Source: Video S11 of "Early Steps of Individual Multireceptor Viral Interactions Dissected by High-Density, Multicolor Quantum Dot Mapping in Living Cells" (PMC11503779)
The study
The authors label three membrane components of living human immature dendritic cells (grown from healthy donors' blood monocytes) with quantum dots, add virus-like particles (VLPs) carrying GFP-tagged Gag, and map all four by four-color TIRF imaging at the basal membrane.

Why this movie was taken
It is one of four example movies used to illustrate how single VLPs were sorted by their behavior at the membrane. It is a plot of computed positions, not a raw image: each dot is a single-molecule localization, and each frame accumulates those from a 2 s window. Yellow is DC-SIGN, magenta CD44, cyan Gal-9 (added recombinant protein), green the VLP. The caption does not say whether the VLP is HIV-1, SARS-CoV-2 or a mock. Single panel. Camera rate 30 Hz, total observation stated as 90 s; printed windows run from 0-2 s to 85.92-87.92 s and overlap, advancing about 0.24 s per distinct frame. Scale bar 1 µm.

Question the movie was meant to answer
When is the VLP detected during the recording, and where are the three proteins' localizations relative to it over time?

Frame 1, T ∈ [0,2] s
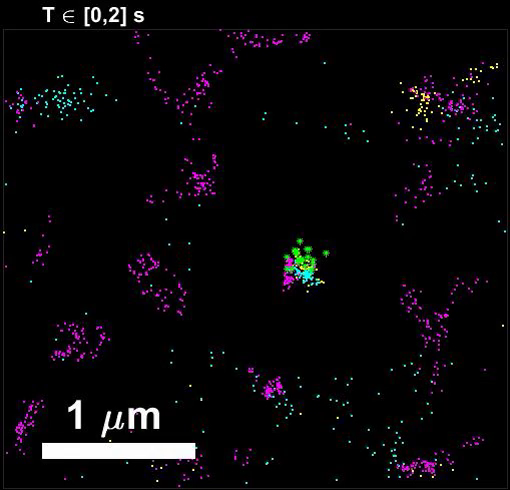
The basal membrane of an immature dendritic cell is meeting a single virus-like particle, whose core carries GFP-tagged Gag. From other work, DC-SIGN is a lectin that captures pathogens by their mannose-rich glycans, CD44 is a hyaluronan receptor that can couple to the cytoskeleton, and galectin-9 (Gal-9) binds CD44 on dendritic cells and limits the size of its clusters [PMC12456409], so it could bridge such glycoproteins. The experiment asks whether these components gather, stay or exchange where the particle sits.

The particle is already detected in this first window, so its arrival was not captured. All three proteins lie at or within roughly 0.2 µm of it: DC-SIGN intermixes with the particle's positions, Gal-9 packs tightly about 0.1 µm to one side of its centre, and CD44 occupies an adjacent flank. This suggests a shared, confined contact site, though proximity does not prove binding. All three are displaced partly toward the same side, so some of this offset could be channel registration rather than a true flank. A 2 s window holds only about 60 camera frames, so each dense patch may be one labelled molecule localized repeatedly, and the particle's spread may partly reflect localization error.

Away from the particle, CD44 forms scattered patches and curved tracks, probably molecules exploring restricted areas, while Gal-9 is often more dispersed. DC-SIGN, CD44 and Gal-9 also meet at a distant site without a detected particle, so their proximity does not require one.

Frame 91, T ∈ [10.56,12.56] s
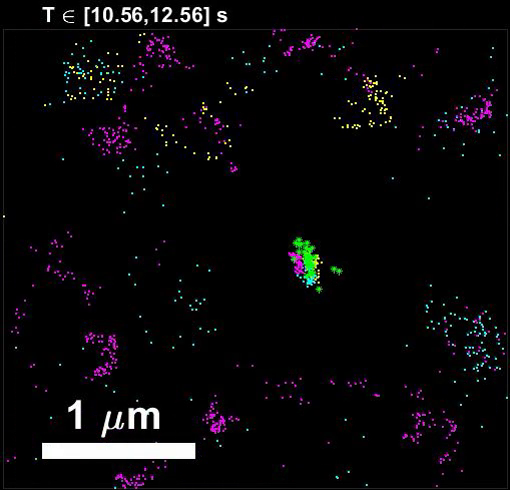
The dendritic cell keeps the particle and all three proteins together at one contact site for about 12 s, while the surrounding membrane keeps reorganizing. CD44 patches elsewhere appear, stretch and disperse within seconds. Free DC-SIGN roams areas up to about half a micrometre wide in a single window, whereas DC-SIGN beside the particle stays within roughly 0.2 µm for most of the interval. That contrast suggests the contact restrains its mobility.

The site is not rigid. Around 9 s, DC-SIGN, Gal-9 and a few of the particle's own positions make a brief excursion to one side. The whole group, CD44 included, then shifts by roughly 0.1-0.15 µm and returns by about 11.5-12 s. A distant CD44/Gal-9 patch does not follow, so drift is an unlikely cause. The shared excursion strengthens the case for physical linkage, though a moving membrane domain could carry them together.

No additional molecules visibly stream in across the sparse surrounding zone, so the site looks retained rather than growing.

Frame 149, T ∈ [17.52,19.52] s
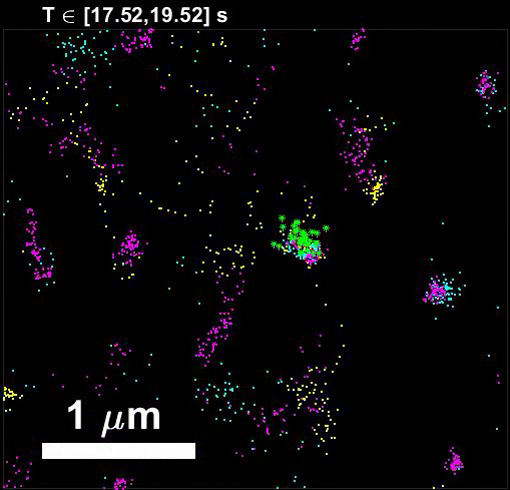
The contact site keeps CD44, Gal-9 and some DC-SIGN while further DC-SIGN passes through it. CD44 shifts from one flank of the particle, through its centre, to the side where Gal-9 sits, so the partners rearrange without separating. DC-SIGN is tightly packed there until about 16-17 s, then its positions spread around the particle, yet the number within 0.2 µm hardly changes. A DC-SIGN track crosses from a neighbouring DC-SIGN area to the particle's flank at about 17-17.5 s. Another then leads away on the opposite side, to a patch about 1 µm off by about 18-19 s. That order favours one passing molecule over release of the DC-SIGN already there, and revises my earlier view of the site as closed to outside traffic.

A separate CD44/Gal-9 patch condenses to about 0.2 µm with no particle. Gal-9 crosslinking could explain this, so the pair's persistence at the particle need not depend on the particle.

Brief, sparse particle detections farther out vanish by 14 s and are probably stray.

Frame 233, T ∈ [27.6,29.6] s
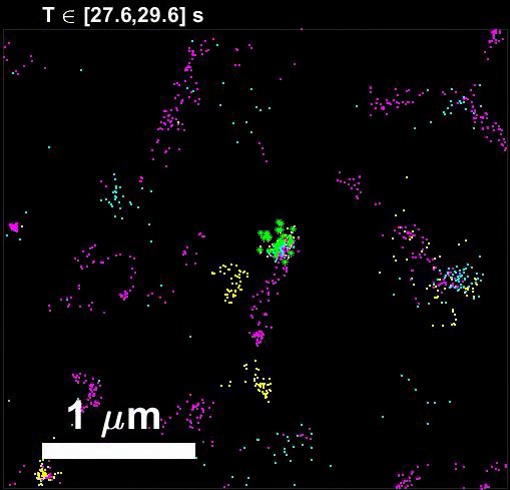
The contact site holds Gal-9 most firmly, while DC-SIGN and now CD44 move in and out around it. Gal-9 stays packed against the particle in every window. Around 21-23 s, it stretches with CD44 and the particle itself over about 0.3 µm, then recompacts within about 2 s, again suggesting linkage or a shared moving membrane patch.

DC-SIGN behaves more like a visitor. A track reaches the particle from the direction of the neighbouring CD44/DC-SIGN patch, skirts its flank, and by 24.5 s another leads away on the far side. One passing molecule could explain both. A separate DC-SIGN patch then tightens briefly about 0.4 µm away and loosens without joining, so confinement does not require this particle.

Between about 27 and 29 s, CD44 positions extend progressively outward from the particle and end in a compact spot roughly 0.6 µm off, while some CD44 remains. That outward order favours partial release, so my earlier view that CD44 was stably retained was too strong.

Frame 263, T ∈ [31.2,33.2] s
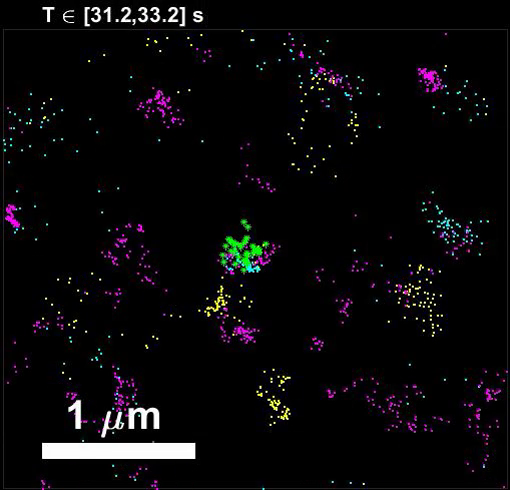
The particle, Gal-9 and part of the CD44 pool move together along the membrane while DC-SIGN makes another brief contact. The group stretches from about 29 s and resettles roughly 0.2 µm away. It has not returned by this window, whereas a compact CD44 patch far off barely moves, so drift is unlikely. This again favours linkage, or a moving membrane patch that carries all three.

DC-SIGN comes up to the particle's flank around 29-31 s. It then shifts off to a patch about 0.35 µm away, next to the CD44 spot, leaving few positions at the particle. This fits weak or transient engagement, or simply a passing molecule.

The CD44 trail has gone, yet CD44 persists both at the particle and at the outlying spot. At least two labelled CD44 molecules are therefore probably present, consistent with partial release.

In the distant particle-free assembly, Gal-9 and DC-SIGN separate within these seconds, so the particle's Gal-9/CD44 association looks more durable by comparison.

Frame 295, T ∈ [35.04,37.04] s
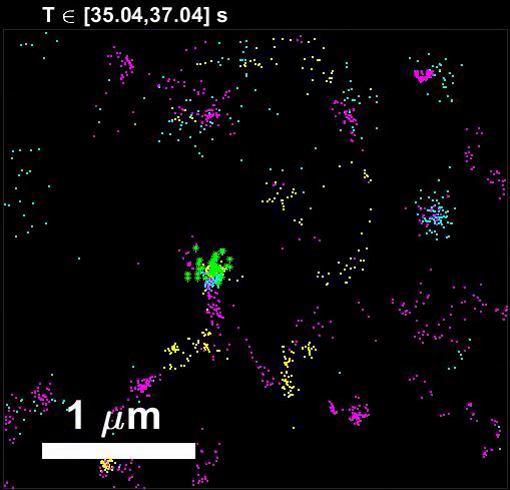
The Gal-9-bearing contact site keeps moving while CD44 and DC-SIGN exchange along a narrow strip of membrane beside it. The particle shifts another 0.2 µm or so and Gal-9 travels with it, still packed on the same side. A compact CD44 patch far off barely moves, so the shift is probably real.

DC-SIGN first closes the gap to the Gal-9 side at about 32-34 s, then spreads back along the strip and withdraws to about 0.4 µm. A few DC-SIGN positions then appear within the particle, from either a second molecule or a quick return.

CD44 at the particle thins to a few visible positions around 33-35 s. The outlying CD44 spot then stretches into a column that reaches Gal-9, while another CD44 track branches off toward a separate DC-SIGN patch. CD44 also gathers again on the particle's far flank. This favours two-way exchange over the one-way release I suggested earlier, though particle symbols may have hidden some CD44. Cortical actin probably channels this shared path, though a moving membrane fold could do the same.

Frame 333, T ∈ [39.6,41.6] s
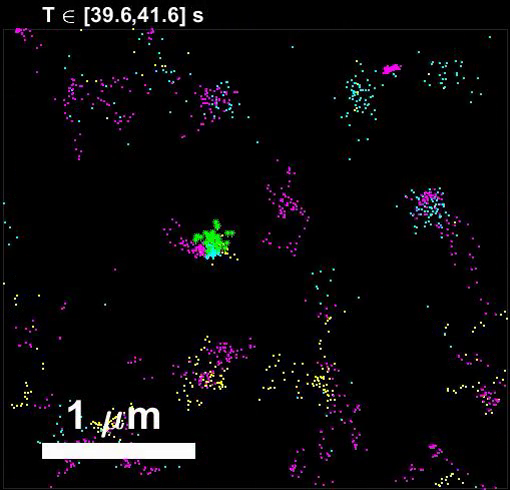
The contact site breaks its link with the strip of membrane beside it and closes up again around the particle, Gal-9 and a small CD44 pool. By about 37-39 s the CD44 column has pulled back from Gal-9. Its outer part gathers with DC-SIGN in a mixed patch roughly 0.6-0.8 µm away, with little Gal-9 and no detected particle.

The particle and Gal-9 stretch briefly, then recompact about 0.2 µm farther from the strip. A distant CD44/Gal-9 patch shifts less than 0.1 µm, so drift explains only part of this. The compact CD44 patch I used as a reference slides about 0.2 µm sideways, so it is no longer a fixed marker.

The remaining CD44 condenses against the particle and Gal-9 from about 38 s, then sends out a short trail, consistent with capture that is tight but reversible. A few DC-SIGN positions persist at the particle while others cross the strip, favouring a second DC-SIGN molecule over a quick return.

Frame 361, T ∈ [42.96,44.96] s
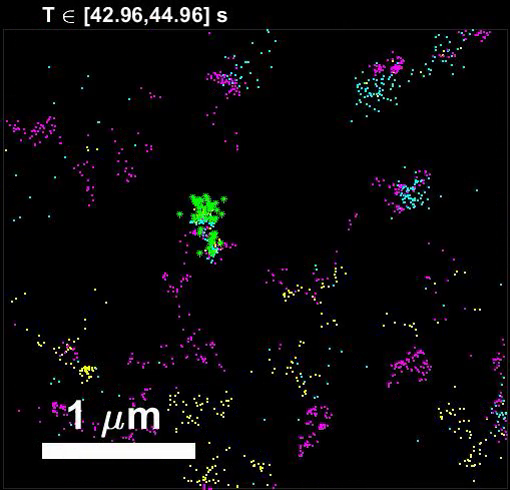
The particle hops about 0.2 µm along the membrane at roughly 43-44 s, and Gal-9 goes with it. Within one 2 s window the particle occupies two clusters, but the older one empties as the new one fills, so one particle moving fits better than two. Gal-9 lies at the same offset from the particle at both positions, so the two moved together. The fixed direction of that offset may be only channel registration. A few DC-SIGN positions also persist in the group. Some distant CD44/Gal-9 patches shift in a similar direction, yet a compact CD44 patch barely moves, so uniform drift cannot explain the hop.

CD44 first gathers around the particle, then spreads mostly around its old position and the gap, so it may be lagging or hidden under particle symbols. A new CD44 track links this area with the strip again, though its direction is unclear.

In the strip, DC-SIGN disperses by about 42-43 s while CD44 stays, so their mixed patch was transient. Without much Gal-9, it probably lacked a stable crosslink.

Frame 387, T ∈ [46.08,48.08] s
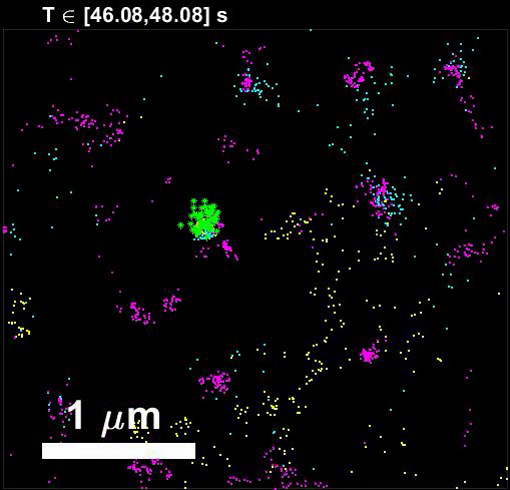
The contact site settles after its hop: the particle and Gal-9 stay packed together close to the new position, and the old one empties. This supports a single particle that moved with its Gal-9 attached. Elsewhere, a Gal-9 patch that had been dense beside CD44 scatters while CD44 stays clustered, so the pairing at the particle looks longer-lived, probably because more bonds hold it.

CD44 is more changeable. Its track toward the strip breaks up by about 46-47 s, leaving separate patches, and a second, sparse track briefly approaches the particle from a distant CD44/Gal-9 patch. CD44 then condenses into a small spot about 0.2 µm from the particle's centre, beside the Gal-9 side. This may be a molecule leaving the contact or one newly confined there.

Nearby DC-SIGN, tightly clustered with CD44 until about 46 s, gives way to paths extending over a micrometre. This suggests a switch from trapping to free diffusion, though several molecules may contribute. A few DC-SIGN positions remain at the particle.

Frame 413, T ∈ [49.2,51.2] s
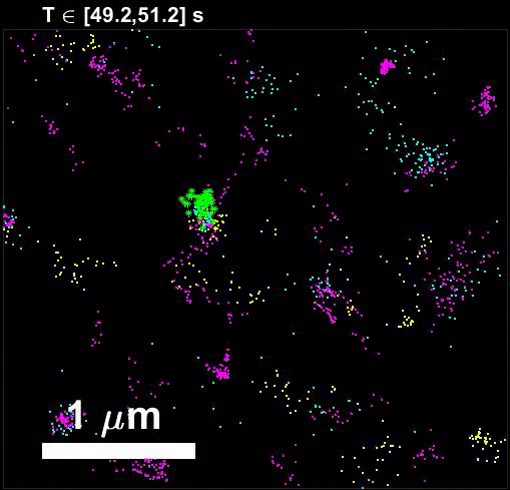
The contact site draws in DC-SIGN again while its CD44 loosens and exchanges, and Gal-9 alone stays firmly packed against the particle. From about 48.5 s, DC-SIGN positions build up around the Gal-9 side and along a path 0.4-0.5 µm away. DC-SIGN's direction of travel is unclear, and two molecules may be present, but this is its strongest return in many seconds.

The small CD44 spot beside Gal-9 first stretches toward it, then disperses by about 50 s, so its confinement was temporary. A CD44 track meanwhile joins the particle to an emptying CD44 patch about 0.7 µm away, and another track leads off the opposite side. One CD44 molecule passing the site could explain both.

About 1 µm away, CD44 and Gal-9 assemble a new patch without a detected particle from about 49.5 s, as a nearby compact CD44 patch empties along a connecting track. CD44 was probably released from one trap and caught in another, perhaps by Gal-9 crosslinking.

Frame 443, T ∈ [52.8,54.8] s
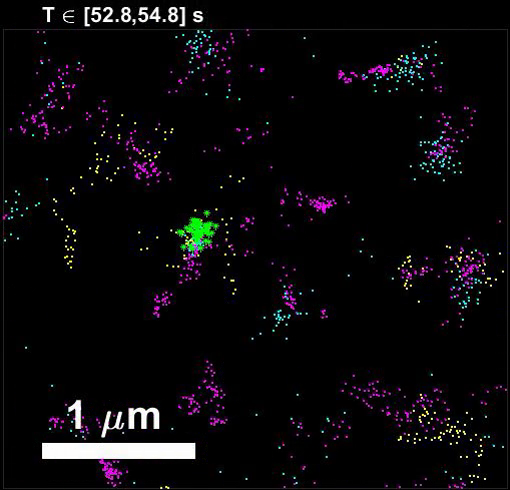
The particle creeps about 0.15-0.2 µm toward its Gal-9 side over roughly 3-4 s, and Gal-9 moves with it, even as the looser partners redistribute. This is more gradual than the earlier hop, and distant CD44 and Gal-9 patches do not follow, so drift is unlikely. Gal-9 shows about as many positions at the end as before.

DC-SIGN loosens only in part. From about 51 s some of it spreads from the Gal-9 side along a sparse path, and the densest DC-SIGN cluster beside Gal-9 thins. Even so, the positions within 0.2 µm of the particle barely fall in number and shift toward its other flank. That fits partial release, or a second molecule held in place. CD44 instead draws in: its broad loop narrows to a short tail beside Gal-9, leaving a small separate spot about 0.5 µm away, while its track off the opposite side disappears.

The particle-free CD44/Gal-9 patch about 1 µm away loosens by 51-52 s, its CD44 stretching toward a newly condensing spot. That assembly was therefore short-lived, perhaps held by too few crosslinks, though its molecules may simply have crossed paths.

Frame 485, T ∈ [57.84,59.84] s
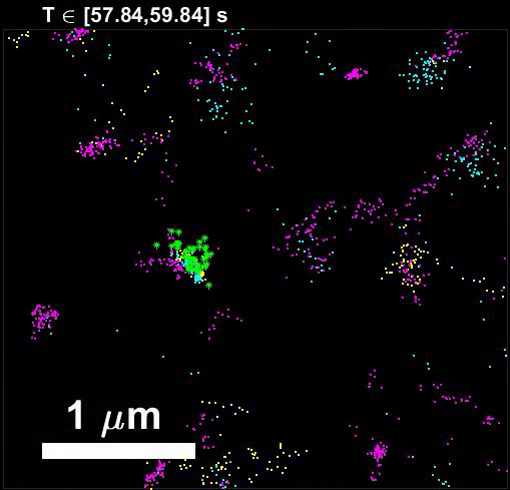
The contact site stretches, shifts and tightens again, with DC-SIGN, Gal-9 and CD44 all still at the particle. It is compact at about 54.5-56.5 s, then its detections spread over roughly 0.3 µm, and by this window its dense core lies nearly 0.2 µm farther toward the Gal-9 side. Gal-9 moves with it and is clearly visible again at that edge, so its earlier thinning was probably not loss. Distant compact CD44 and CD44/Gal-9 patches barely move after about 55 s, so drift is unlikely.

DC-SIGN collects along one flank of the stretched particle, then packs into a tiny spot beside Gal-9. Some DC-SIGN is therefore firmly confined here, and my description of its engagement as simply weak was too broad.

CD44's tail shrinks by about 55 s. CD44 then reappears within the particle and ends on another flank with a short trail, fitting reversible capture. The outlying CD44 spot travels outward, perhaps forming the compact patch now about 1 µm away.

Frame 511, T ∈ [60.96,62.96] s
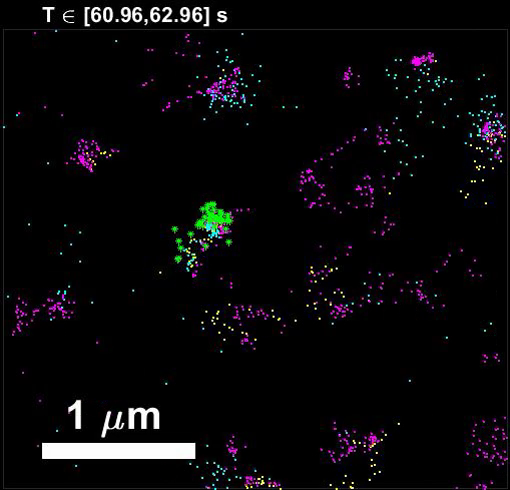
The particle makes its fastest hop yet, about 0.3 µm, and Gal-9 goes with it at the same offset. The contact stays compact until about 61.3 s, and positions reach the new site within roughly half a second. The old cluster then empties as the new one fills, again fitting one particle. A distant CD44 patch shifts slightly the opposite way, so drift is unlikely. Gal-9 keeps its offset although the particle now travels the other way, so Gal-9 neither trails behind nor leads. The offset may therefore be channel registration, and says nothing about what drives the hop. Rapid escape from one cytoskeletal corral to the next is a plausible cause.

CD44 appears near the destination about 1 s before the hop, but whether it helps capture the particle is unclear. By this window CD44 also flanks Gal-9 there. DC-SIGN lies mainly along the path and at the old site, so it may lag or be released; its tight spot was therefore brief.

Elsewhere, a loosely separated CD44/Gal-9 pair merges without a particle, and a long-compact CD44 patch jumps over 0.4 µm.

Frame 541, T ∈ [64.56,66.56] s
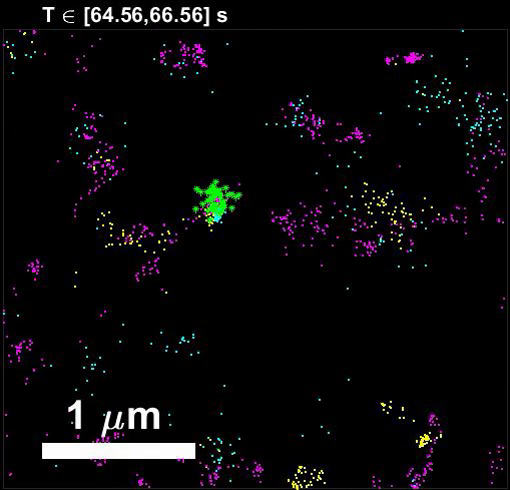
The particle completes its hop and keeps Gal-9 with it. The old site is empty by about 62-64 s, and the group then creeps roughly 0.1 µm farther while a compact distant CD44 patch moves little. From about 63.5 s the particle's positions fan out to about 0.3 µm, yet Gal-9 packs into a tighter spot on the same side. The particle may be wobbling about a Gal-9-rich anchor. Fading GFP is an unlikely cause of the spread, because the particle is still detected at least as densely as in the opening windows, though ordinary localization noise could contribute.

DC-SIGN reappears beside Gal-9 at 62-64 s, so some probably followed the particle late, rather than being lost as I suggested. A separate DC-SIGN patch, first about 0.7 µm away, extends toward the contact and mixes with CD44. A sparse CD44/DC-SIGN path now joins them, suggesting exchange of unclear direction.

Elsewhere, DC-SIGN packs tightly without a particle, so such trapping does not require one. The merged CD44/Gal-9 patch loses most of its Gal-9 within seconds, unlike the contact.

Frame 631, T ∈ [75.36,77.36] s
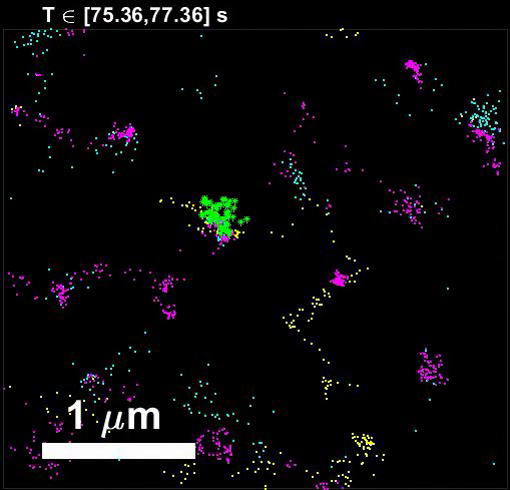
The contact site largely stays in place while CD44 passes through it and DC-SIGN leaves and returns. The particle creeps only about 0.1 µm in some 11 s, and a distant CD44 patch shifts similarly, so drift may explain part of it. Gal-9 stays packed on the same side until about 74-75 s; few positions show now, perhaps because symbols hide them or Gal-9 is loosening.

CD44 positions bridge to the particle from a neighbouring CD44/DC-SIGN area at 66-68 s, then pack beside Gal-9 by 68-70 s as the bridge vanishes, favouring capture. New CD44 tracks lead off one side, then another, at 72-75 s, so retention is reversible.

The sparse path to the earlier DC-SIGN patch is gone by 66-68 s. DC-SIGN then falls to at most a few visible positions at the particle for about 7 s, the longest gap so far, while Gal-9 and CD44 stay. Gal-9 therefore remains without detectable DC-SIGN. In this window DC-SIGN trails along one flank and forms a small spot on the other, while free DC-SIGN traces a zigzag over 1 µm long, probably rapid diffusion.

A distant CD44/Gal-9 pair persists for about 10 s without a particle, so I overstated how uniquely durable their pairing is here.

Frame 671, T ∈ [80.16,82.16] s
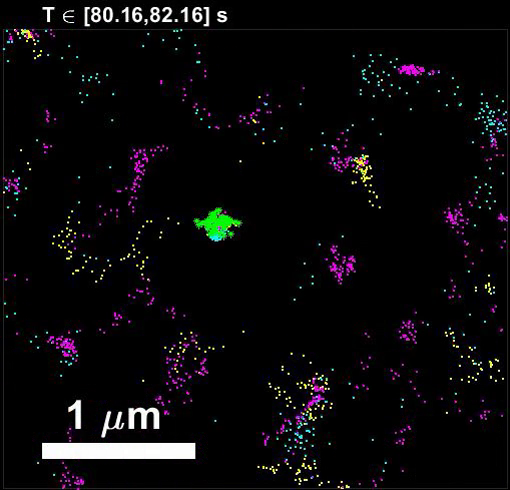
The contact site releases DC-SIGN but holds Gal-9. DC-SIGN leaves the particle's flank at about 77-79 s, pauses briefly about 0.2 µm beyond the Gal-9 side, then spreads through a patch and on into loops several tenths of a micrometre away. This order favours departure of one labelled molecule, from brief confinement to free diffusion. By this window a sparse DC-SIGN path points back toward the particle but stops short, so recapture is not shown.

Gal-9 again forms a dense spot on its usual side, so its thinning at 75-77 s was probably hidden positions rather than loosening. CD44 shifts from beside Gal-9 into the particle, where few positions remain visible; it may be masked or leaving. The particle moves less than 0.1 µm.

About 0.8 µm away, a particle-free CD44/Gal-9 patch loses its Gal-9 as CD44 stretches into a column. Another DC-SIGN population condenses beside CD44 roughly 1 µm off, so confinement there needs no detected particle.

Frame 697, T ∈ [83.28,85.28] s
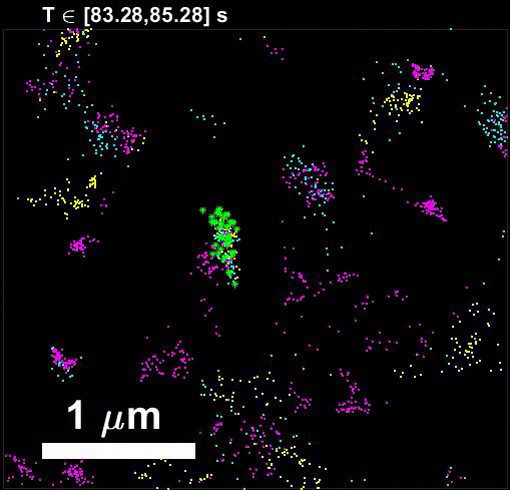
The contact site is on the move again, with the particle, Gal-9 and DC-SIGN stretching together toward the Gal-9 side. It stays compact until about 83 s, then the particle's positions lengthen from about 0.25 to 0.5 µm. Particle detections do not thin as this happens, so fading GFP does not explain the spread. Gal-9 and DC-SIGN elongate with the particle while distant CD44 patches shift less than 0.1 µm. This again favours linkage or a shared moving membrane patch.

CD44 first appears about 0.3 µm beyond the Gal-9 side, becomes joined to the site by a sparse trail, then gathers on the particle's flank. Capture or a brief excursion and return would fit.

The outlying DC-SIGN withdraws into a tight spot about 0.8 µm away, so it was not recaptured. DC-SIGN at the particle is probably a second molecule, previously masked; my "releases DC-SIGN" was too complete.

Elsewhere, DC-SIGN leaves a CD44 patch along a roughly 0.7 µm path while Gal-9 mixes in, a partner exchange without a detected particle.

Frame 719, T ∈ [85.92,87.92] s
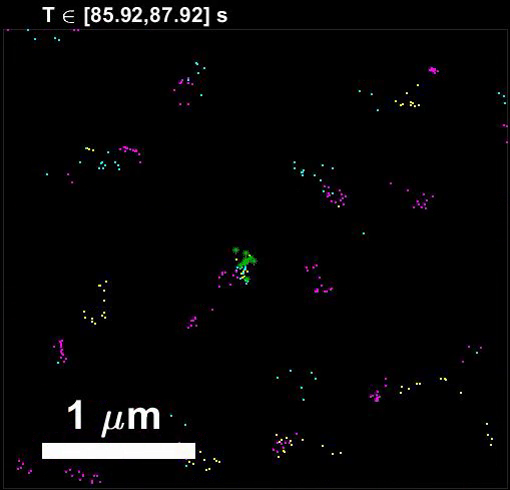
The contact site finishes its stretch by moving: the particle leaves its old end and gathers again roughly 0.2 µm away, toward the Gal-9 side, by about 86 s. Gal-9 and some DC-SIGN go with it. Nearby CD44 and Gal-9 patches shift in different directions, so uniform drift is unlikely.

A CD44 track links an outlying patch to the particle's flank. The far end empties first, which favours travel toward the contact, though lasting capture is not shown. The distant DC-SIGN spot disperses into loops over about 0.8 µm, so its confinement was brief.

All four components then thin together across the field, including far from the particle. The recorded positions probably end near 86 s, so this is not dissociation.

The particle is thus detected from first window to last, with Gal-9 its steadiest neighbour and CD44 and DC-SIGN repeatedly present but exchanging. Linkage remains likely, not proven.

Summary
A dendritic cell held one virus-like particle at a small, mobile contact on its basal membrane throughout the recording. Gal-9 stayed about 0.1 µm from the particle in every window and travelled with it, including during hops of about 0.2 µm (43-44 s) and 0.3 µm (near 61.5 s). The particle ranged over about 0.8 by 0.5 µm, ending about 0.4 µm from where it began. Distant patches mostly did not follow, so drift explains little of this. Its GFP signal did not fade.

CD44 and DC-SIGN were looser partners. CD44 spread into a neighbouring strip of membrane and regathered (27-41 s), then passed through the contact again (66-75 s); few positions showed at the particle around 33-35 s and 79-83 s. DC-SIGN was near the particle in most windows until about 66 s, with short gaps, but almost vanished at about 67-74 s and 78-82 s, returning between and after. At least one DC-SIGN passage (17-18 s) and one departure (77-79 s) can be followed. In dendritic cells Gal-9 interacts with CD44 and limits the size of its clusters [PMC12456409], so crosslinking of glycoproteins probably helps keep the contact together, while cortical actin may limit its movement. Neither was tested. The fading of all four signals after about 86 s probably marks the end of the data.

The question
The particle was detected from the first window (0-2 s) to the last (85.92-87.92 s), so neither arrival nor departure was captured. In two of the study's other example movies the particle disappears, after about 20 s in one and within several seconds in the other, so this one shows prolonged engagement. Gal-9 lay about 0.09 µm from the particle's centre, in almost the same direction in nearly every window. CD44 was visible within 0.25 µm in about 95% of windows but moved between flanks and tracked outward (27-29, 49-51, 72-75 s). DC-SIGN was visibly present in about two thirds of them, and lay mostly about 0.35 µm away at 31-33 s.

The movie clearly answers when the particle was detected, but only partly where the proteins were: particle symbols hide some positions, molecules cannot be counted, and proximity does not prove binding.

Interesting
1. Gal-9's offset kept nearly the same direction whichever way the particle moved, and CD44 and DC-SIGN near the particle showed, on average, the same offset. A shared offset of 0.07-0.09 µm points to a registration error between the GFP and quantum-dot channels more than to Gal-9 sitting on one side. Confidence: high in the offset, moderate in registration as its cause. Test: multicolour beads imaged in the same field, then remap the contact.

2. The particle alternated between compact stays and quick hops. On other cells, viruses show diffusion, actin-dependent drift and confinement [PMC2777510]. Escape from actin corrals could explain the hops, though a moving membrane patch could too. Confidence: moderate in the hops, low in the mechanism. Test: image actin alongside the particle, then apply latrunculin and compare dwell times and step lengths.

3. CD44 and Gal-9 formed patches without a detected particle, some lasting seconds and one about 10 s, but DC-SIGN was rarer there. It was visible at about one in nine sampled dense Gal-9 patches away from the particle, against two thirds of sampled windows at the contact. Gal-9 may build platforms that a particle and DC-SIGN then join, though this one persistent contact is not a fair sample. Confidence: moderate in the difference, low in its meaning. Test: compare co-confinement times with randomized tracks, with and without lactose, and record before adding particles to see whether they land on such patches.

